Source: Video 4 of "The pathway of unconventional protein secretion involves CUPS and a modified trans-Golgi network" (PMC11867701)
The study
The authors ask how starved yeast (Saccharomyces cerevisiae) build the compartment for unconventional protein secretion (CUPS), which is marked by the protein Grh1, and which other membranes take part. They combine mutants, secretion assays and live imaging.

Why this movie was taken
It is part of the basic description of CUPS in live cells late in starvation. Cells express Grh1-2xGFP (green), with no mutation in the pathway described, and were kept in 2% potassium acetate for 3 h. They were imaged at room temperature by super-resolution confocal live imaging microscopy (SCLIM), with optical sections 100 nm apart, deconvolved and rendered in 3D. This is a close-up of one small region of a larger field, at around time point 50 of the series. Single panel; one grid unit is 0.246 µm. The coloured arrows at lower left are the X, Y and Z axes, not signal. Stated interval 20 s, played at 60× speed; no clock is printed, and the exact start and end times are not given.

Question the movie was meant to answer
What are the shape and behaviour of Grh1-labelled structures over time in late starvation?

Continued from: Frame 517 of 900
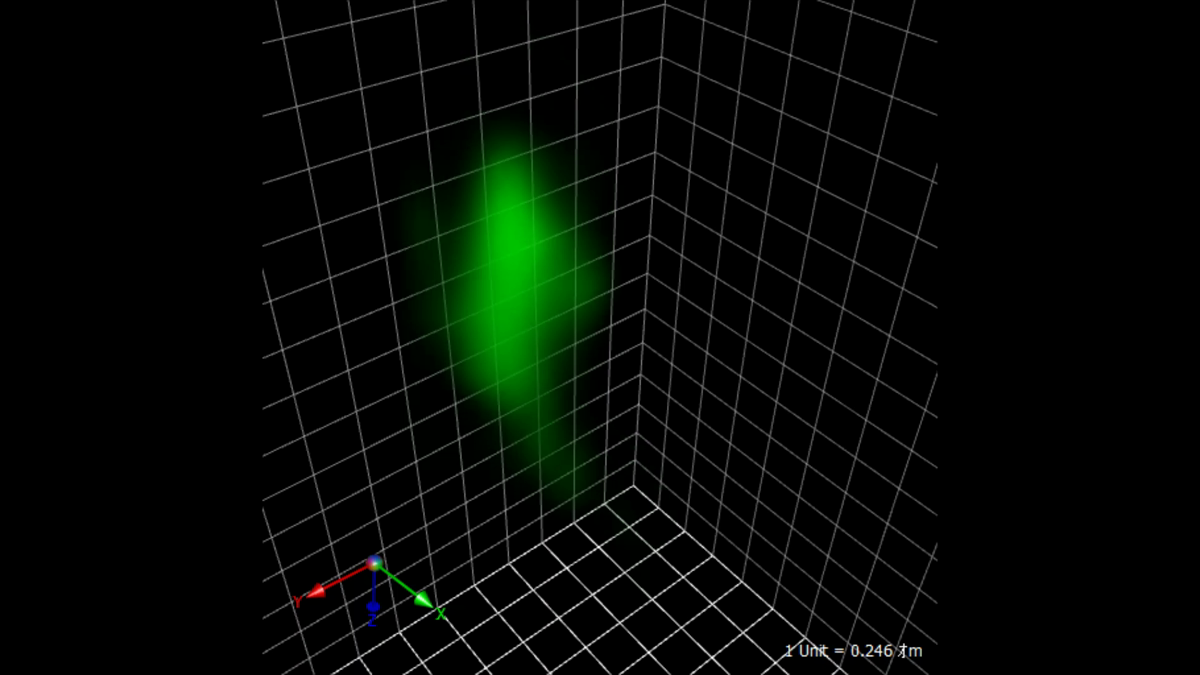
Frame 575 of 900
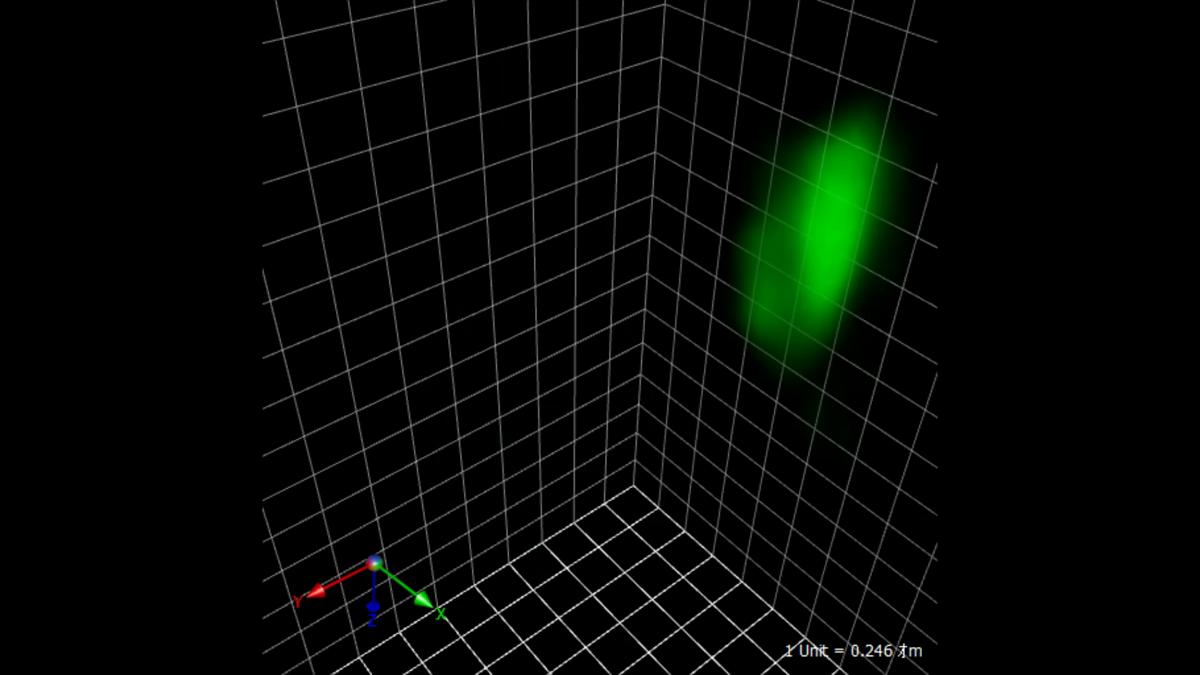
The whole CUPS appears about 1.5 µm away sideways after the latest 20 s step, leaving no detectable Grh1 behind. In the wider view of the same sample (Video 2) it had kept its sideways position within about 0.2 µm for the previous 11 min, and a neighbouring Grh1 structure several micrometres away stays within about a quarter of a micrometre during the jump. A shift of the whole sample is therefore unlikely. Sudden movement or turning of this one cell, or displacement of the CUPS inside it, both remain possible, since no cell outline is visible. A very faint trace below the main body appears with it. A second CUPS entering is less likely, since the first would have to leave at the same moment.

Before that jump, the CUPS reshaped nearly in place for about 100 s. A dense rod with a broad flank loosened into a long, dim, patchy body, regathered into a compact core, then lengthened and brightened before opening into two arms above a shared base. It now shows a rod-and-flank form again, which supports reversible rearrangement of flexible membranes. Regained brightness again argues against lasting Grh1 loss.

The faint lower spot reappeared apart from the main body before the jump, weakening my suggestion that it had joined the CUPS.

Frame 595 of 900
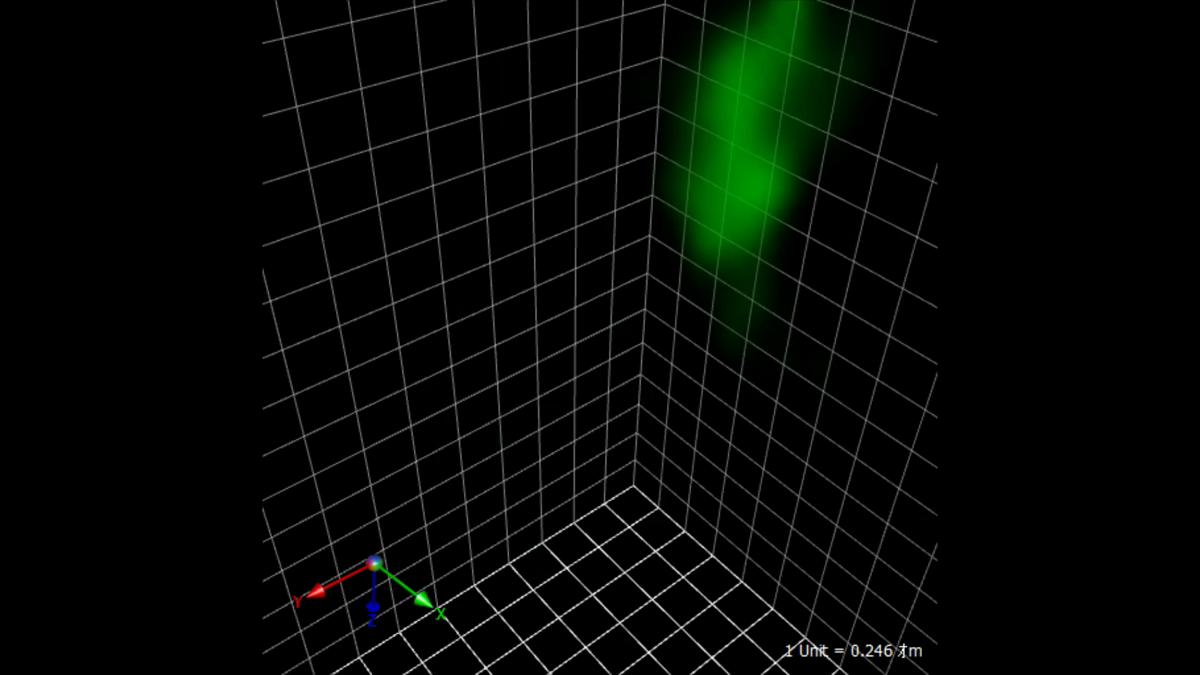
The CUPS fills out and then loosens into a patchy, elongated set of membranes over two 20 s steps. In the first, the rod and dim flank merge into a broad, thick body that stays nearly as bright as the rod had been. Grh1 spreading from the rod alone would have dimmed it, so additional signal is needed: recruitment, membrane turning to overlap, or better focus could supply it, and 20 s sampling cannot choose.

In the second step the CUPS dims and shifts sideways by a few tenths of a micrometre. Grh1 now favours a lower zone and an upper one that continues into a narrow arm, with a dim strand alongside, again suggesting tubules or cisternal edges moving apart. The body also meets the upper edge of the view, so some Grh1 is probably cut off and the dimming need not be loss.

A dim tail now runs on from the lower end. It may be a new extension or the earlier faint neighbour drawn against the CUPS; its link to the previous trace is uncertain.

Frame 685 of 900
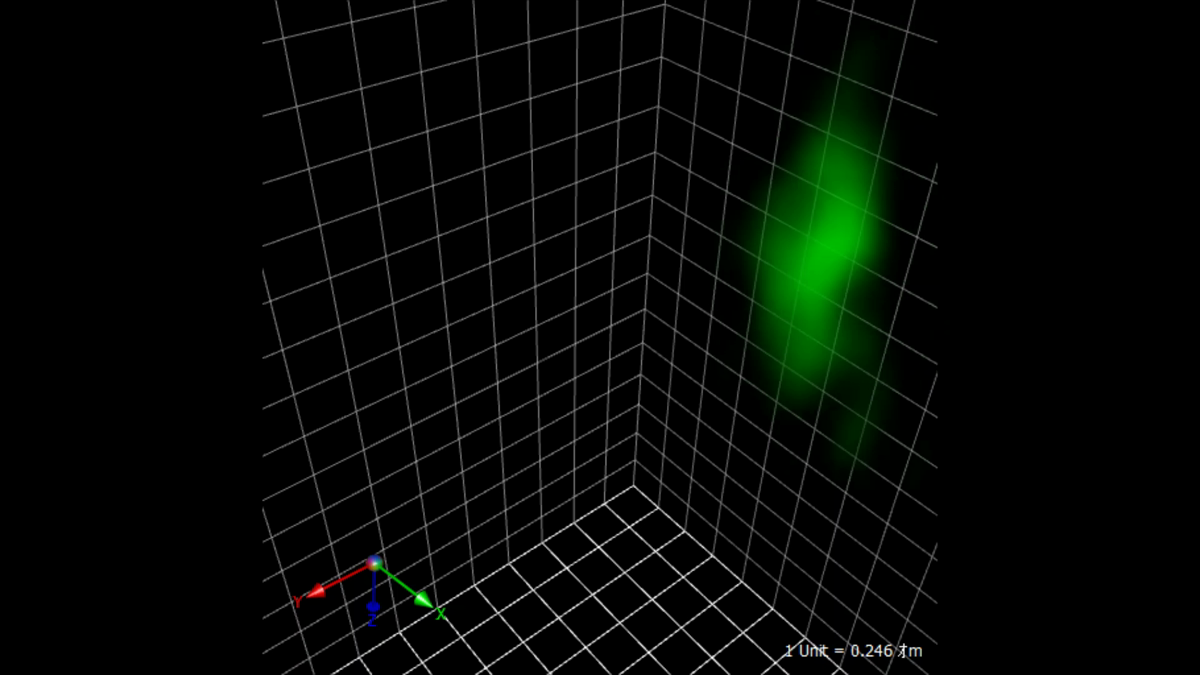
The CUPS opens and regathers again over about three minutes, staying one main compartment. Grh1 first favours a rod on one side, with a dimmer arm beside it and faint prongs below. After a broad form partly cut off by the view's edge, the whole CUPS returns and shifts sideways by roughly 0.7 µm as a long ridge, leaving no visible Grh1 behind. The neighbouring Grh1 structure in the wider view (Video 2) hardly moves in that step, so sample drift is unlikely; this cell, or the CUPS within it, has moved.

The clearest reshaping follows with the body largely in view: Grh1 separates into a narrow upper arm and a small dense lower tip, linked by dimmer signal beside a broad flank. Within about 40 s it concentrates in a central, slanting core, brighter than at the start. Flexible tubules or a curved cisterna drawing together, or overlapping after rotation, would fit; recruitment or focus could add signal.

A faint strand now lies beyond the lower end, weakly joined along the flank. Its changing neighbours leave tubule and separate carrier equally open.

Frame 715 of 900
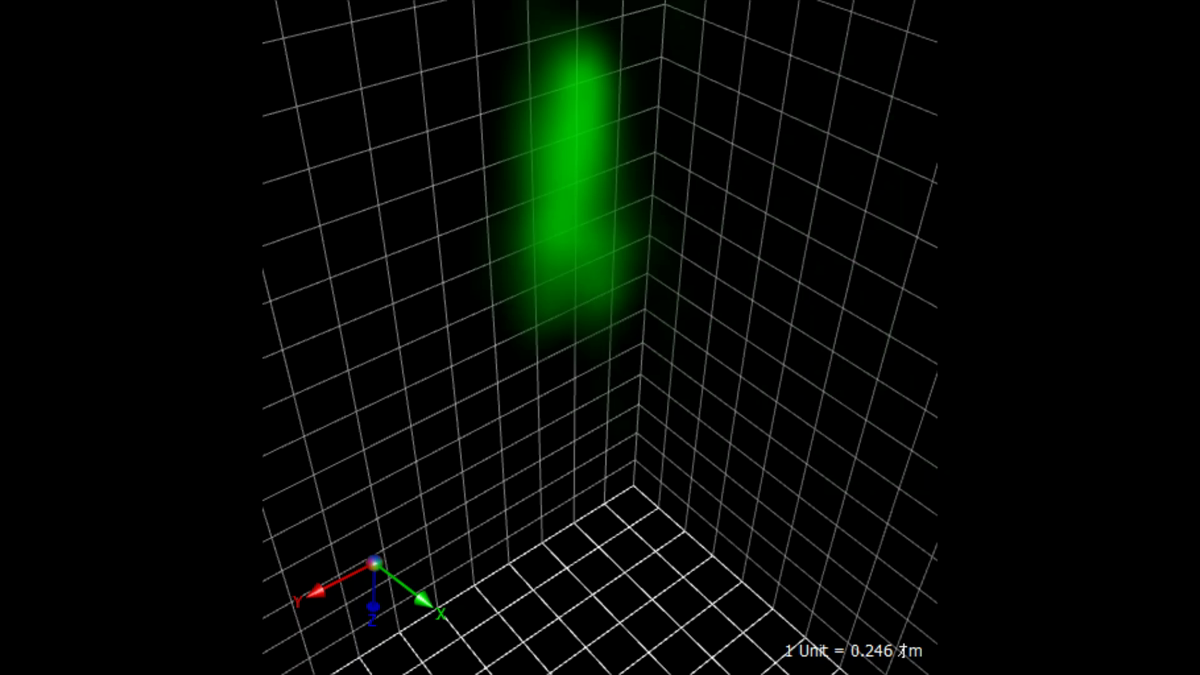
The CUPS shrinks to a small Grh1-rich core and then regrows into a long, thick body, all within three 20 s steps, while travelling. First, the slanting core splits into two staggered zones, the lower one denser. Grh1 is next confined to a core about half a micrometre long, with a dim flank and a very faint strand above. Folding alone should brighten the core, yet area and brightness both fall, so some membrane probably left focus, or Grh1 thinned out or entered the cytosol.

The body then lengthens again, ending in two blunt lower lobes, and its summed signal more than triples in one step. This recovery is too fast for new Grh1-GFP to be made and mature, so existing protein must account for it, through refocusing, rotation or recruitment.

The compartment moves about 1.4 µm sideways overall, in three steps of roughly 0.4-0.6 µm. One of these coincides with the regrowth, so changed focus or depth may account for part of it. The CUPS ends close to the place it held before its earlier jump, while the neighbouring structure (Video 2) does not follow. The lower strand is no longer distinct, leaving its identity unresolved.

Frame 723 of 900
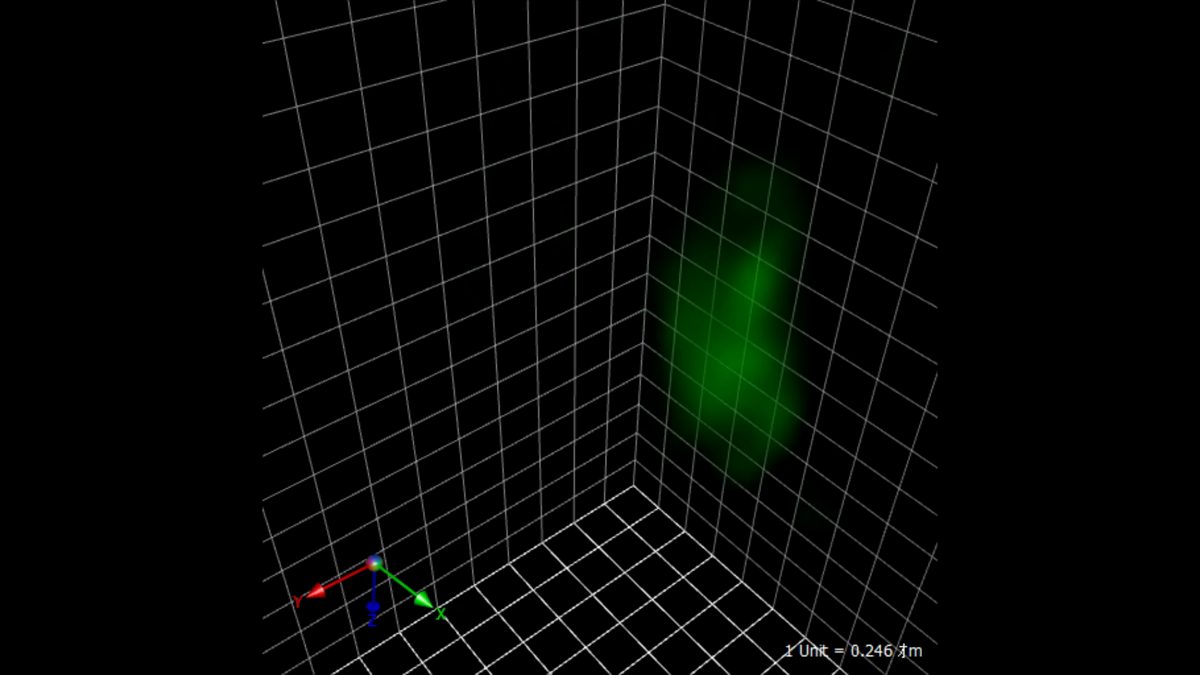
The whole CUPS appears more than a micrometre away within one 20 s step, leaving no detectable Grh1 behind, and it has loosened from a dense, long body into a dim, patchy one. Unlike the earlier jump, the neighbouring Grh1 structure in the wider view (Video 2) also shifts by more than a micrometre in nearly the same direction, so this time both were probably carried together, by movement of the cell or of adjoining cells. A different CUPS replacing this one cannot be excluded.

Translation alone would not change the form: Grh1 now favours a narrow upper rod and a broader lower zone, with a dim flank beside them, a faint cap above and a blunt lower tip. Tubules or cisternal edges moving apart, or a sheet turning broadside, would fit.

The visible body is no larger than before, yet its peak signal has roughly halved and its summed signal has fallen by a similar share. Spreading within the visible body therefore probably cannot explain the dimming. A focus or depth change during the shift, or some Grh1 leaving for the cytosol, is needed.

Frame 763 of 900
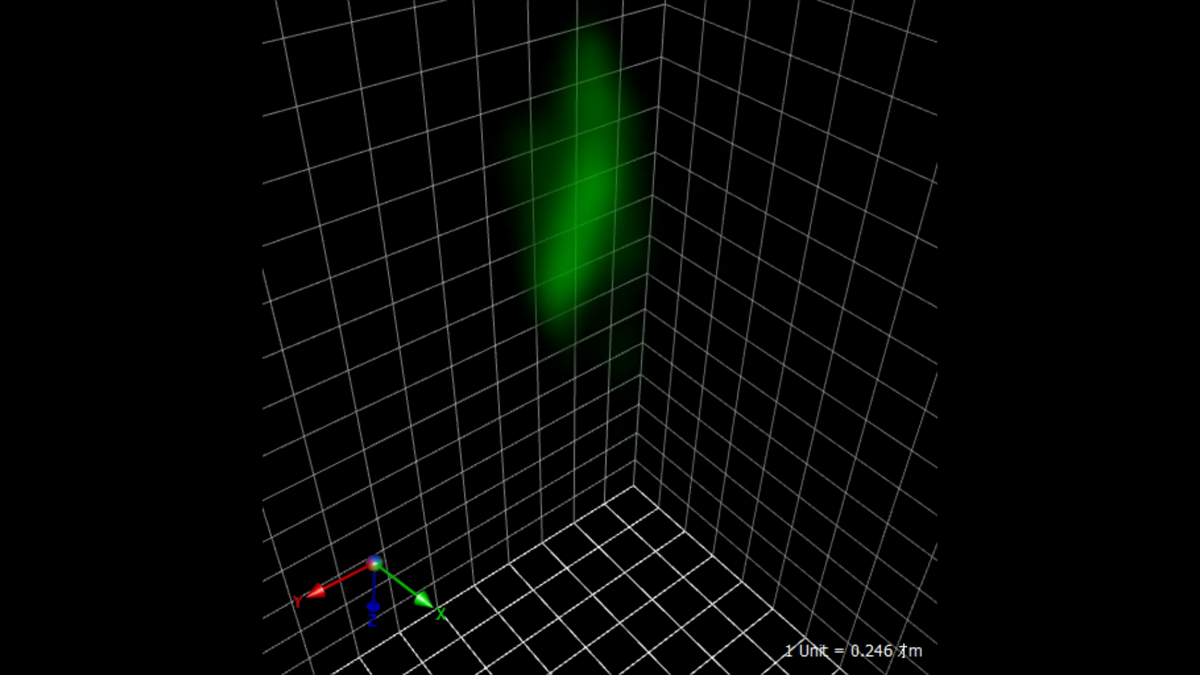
The CUPS opens into a two-armed form and closes again over about 80 s while moving repeatedly, and the quick return of bright signal makes lasting Grh1 loss unlikely for the last dimming. The patchy body first gathers into a slanting rod beside a dim flank, lower in the volume. It then opens into two dim, diverging arms that meet at a base with a thin tail. By the next time point Grh1 fills a dense core, and the CUPS now stretches into a dimmer, longer body with a faint side arm. Sideways steps of about 0.3-0.85 µm accompany these changes, so rotation and focus are harder to separate from reshaping here than during the long stationary period.

Tubules or cisternal edges folding together could produce the core, but from the two-armed form both peak and summed signal roughly double without any shrinkage, so refocusing or recruitment must contribute.

A spot appears below the core, apart from it. In the last step a faint strand lies in a similar place relative to the CUPS, although the CUPS has moved about 0.85 µm. If it is the same element, whole-cell movement or a Grh1-poor tether could have carried both.

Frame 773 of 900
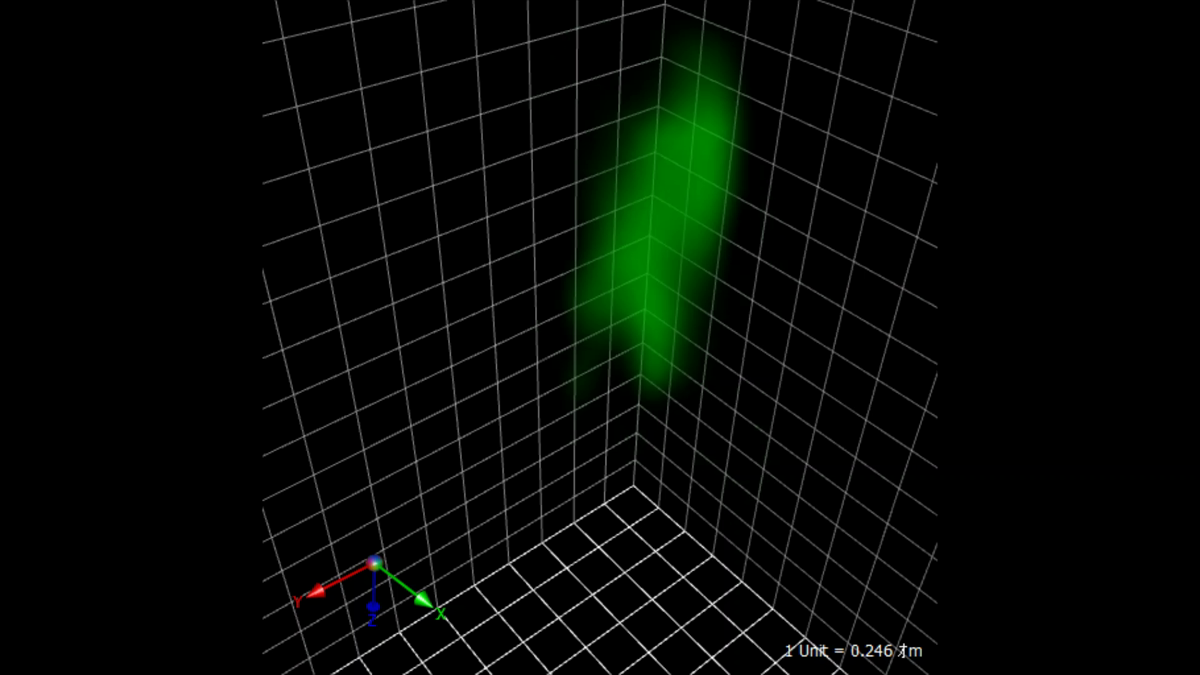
The CUPS broadens into a thick, several-part body within one 20 s step, without losing peak brightness. The single slanting Grh1-rich core gives way to a dense upper zone that runs down into a second dense zone. That zone ends in a tapered lower prong beside a shorter, dimmer lobe. Stretching or unfolding of the same visible membrane should have dimmed it, so signal was probably added by Grh1 recruitment, by membrane coming back into focus or by tubules overlapping after rotation. The forked lower end again fits separate tubules or cisternal edges sharing a base.

The body also shifts sideways by roughly half a micrometre, probably partly with the cell. A faint strand now lies beneath the shorter lobe, on the opposite side of the lower tip from before. If it is the same element, simple shared movement no longer explains its position, weakening my last suggestion; rotation of the whole assembly, or an independently moving carrier, fits better.

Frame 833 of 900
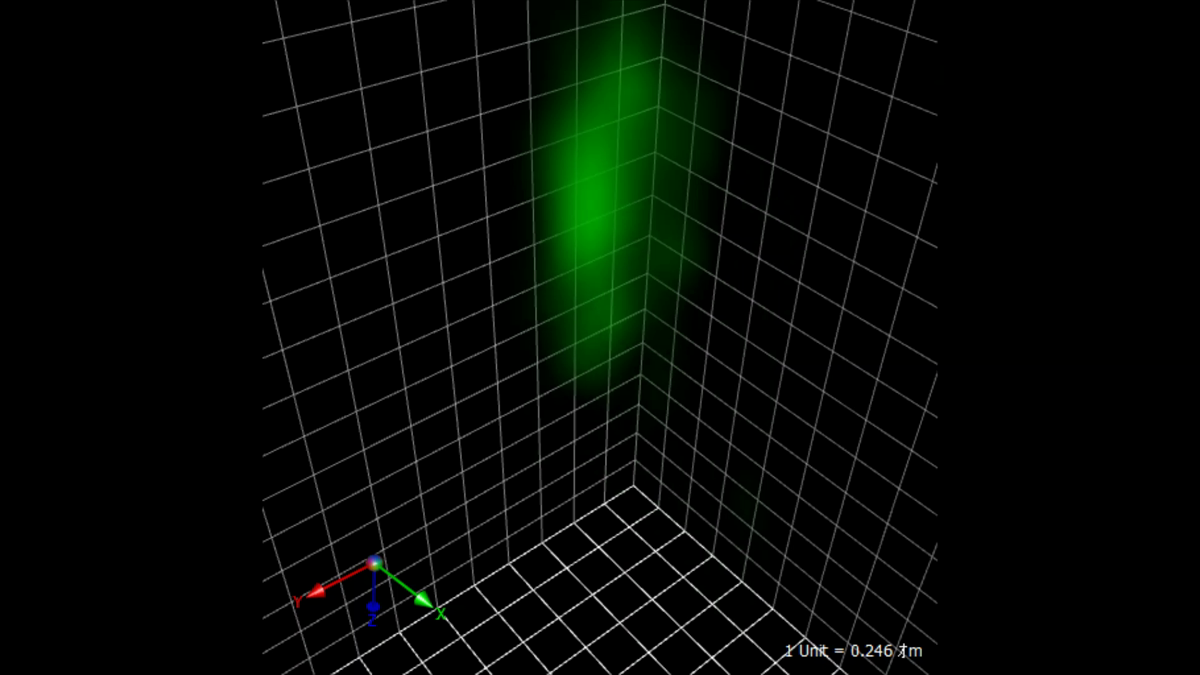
The CUPS opens, closes into a core, spreads into a loop and regathers within about two minutes, still as one main compartment. Grh1 first fills a spindle with a thin tail, then brightens into two unequal arms meeting below, which give way to a dense core with dim flanks. Within 20 s this becomes a broad, dim outline around a Grh1-poor middle, again fitting curved tubules or a cisterna, though not proving a closed cup. Grh1 then remains mainly in a small lower core beneath very faint arms, before returning as a long ridge beside a dim flank. The first changes come with sideways steps of about 0.4-0.7 µm, so turning or refocusing may contribute; the loss and return of signal at the end come with much smaller shifts.

The small core is dimmer as well as smaller, so folding alone cannot explain it; defocus or Grh1 release probably contributes. Its rapid recovery favours refocusing, rotation or recruitment of existing Grh1.

A faint spot below the two-armed form and the dense core has a possible counterpart now, much farther from the CUPS. If it is the same element, a separate carrier fits better than a short, fixed tether, but it is untraceable in between.

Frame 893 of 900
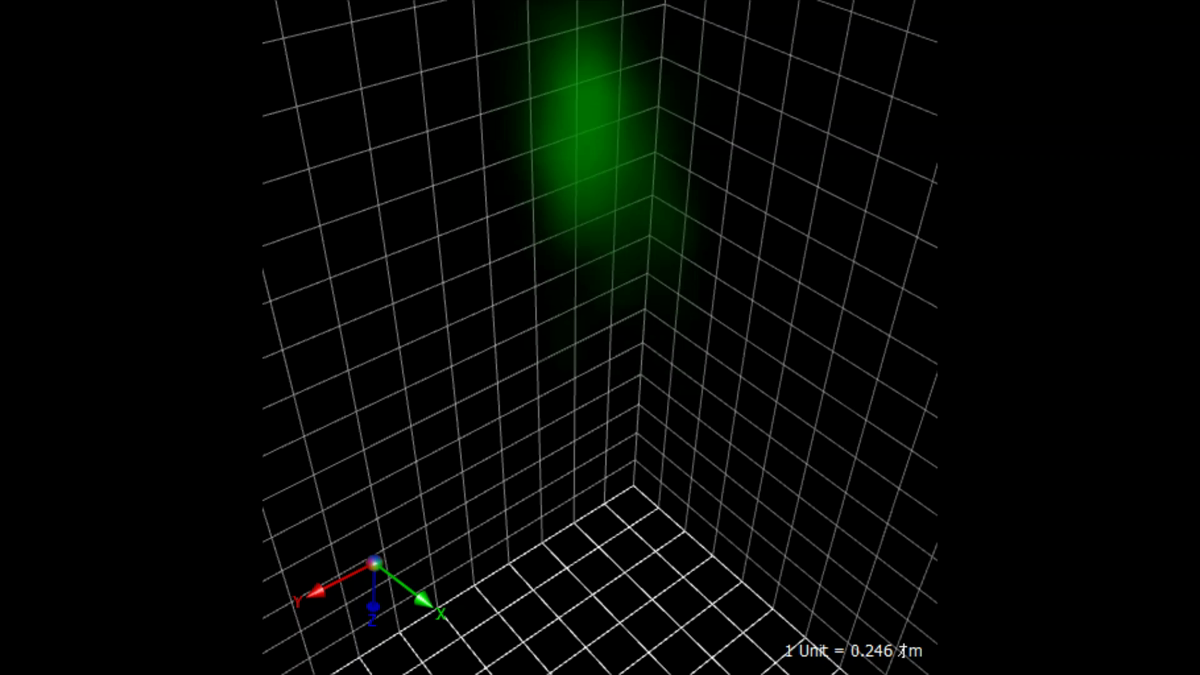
The CUPS goes through one more spread-and-gather cycle in two minutes and is still changing shape as the movie nears its end. It does so with sideways shifts of no more than about 0.3 µm. Grh1 first leaves the long ridge for a short, dense zone on one side of a dim, loop-like outline. It then falls to a faint patch. Within 20 s it is concentrated in a bright lower core beneath two dim upper arms, and by the next time point it fills a broad, evenly labelled ovoid. That bright recovery again favours refocusing, recruitment or overlapping membrane over complete loss. From core to ovoid the peak falls while area grows and summed signal drops only slightly, as expected if tubules or a curved cisterna unfold or turn broadside.

From the bright-core stage on, the body meets the upper edge of the view, where some Grh1 is probably cut off, and it ends as a shorter, dimmer ovoid with a slanting flank. This last dimming has no later frame here to test it.

The distant spot fades at the first step, a small spot lies nearer, below the faint patch, and a tail joins the broad ovoid, so no lasting tether can be traced. Overall, the movie favours a persistent but flexible membrane compartment over a fixed body.

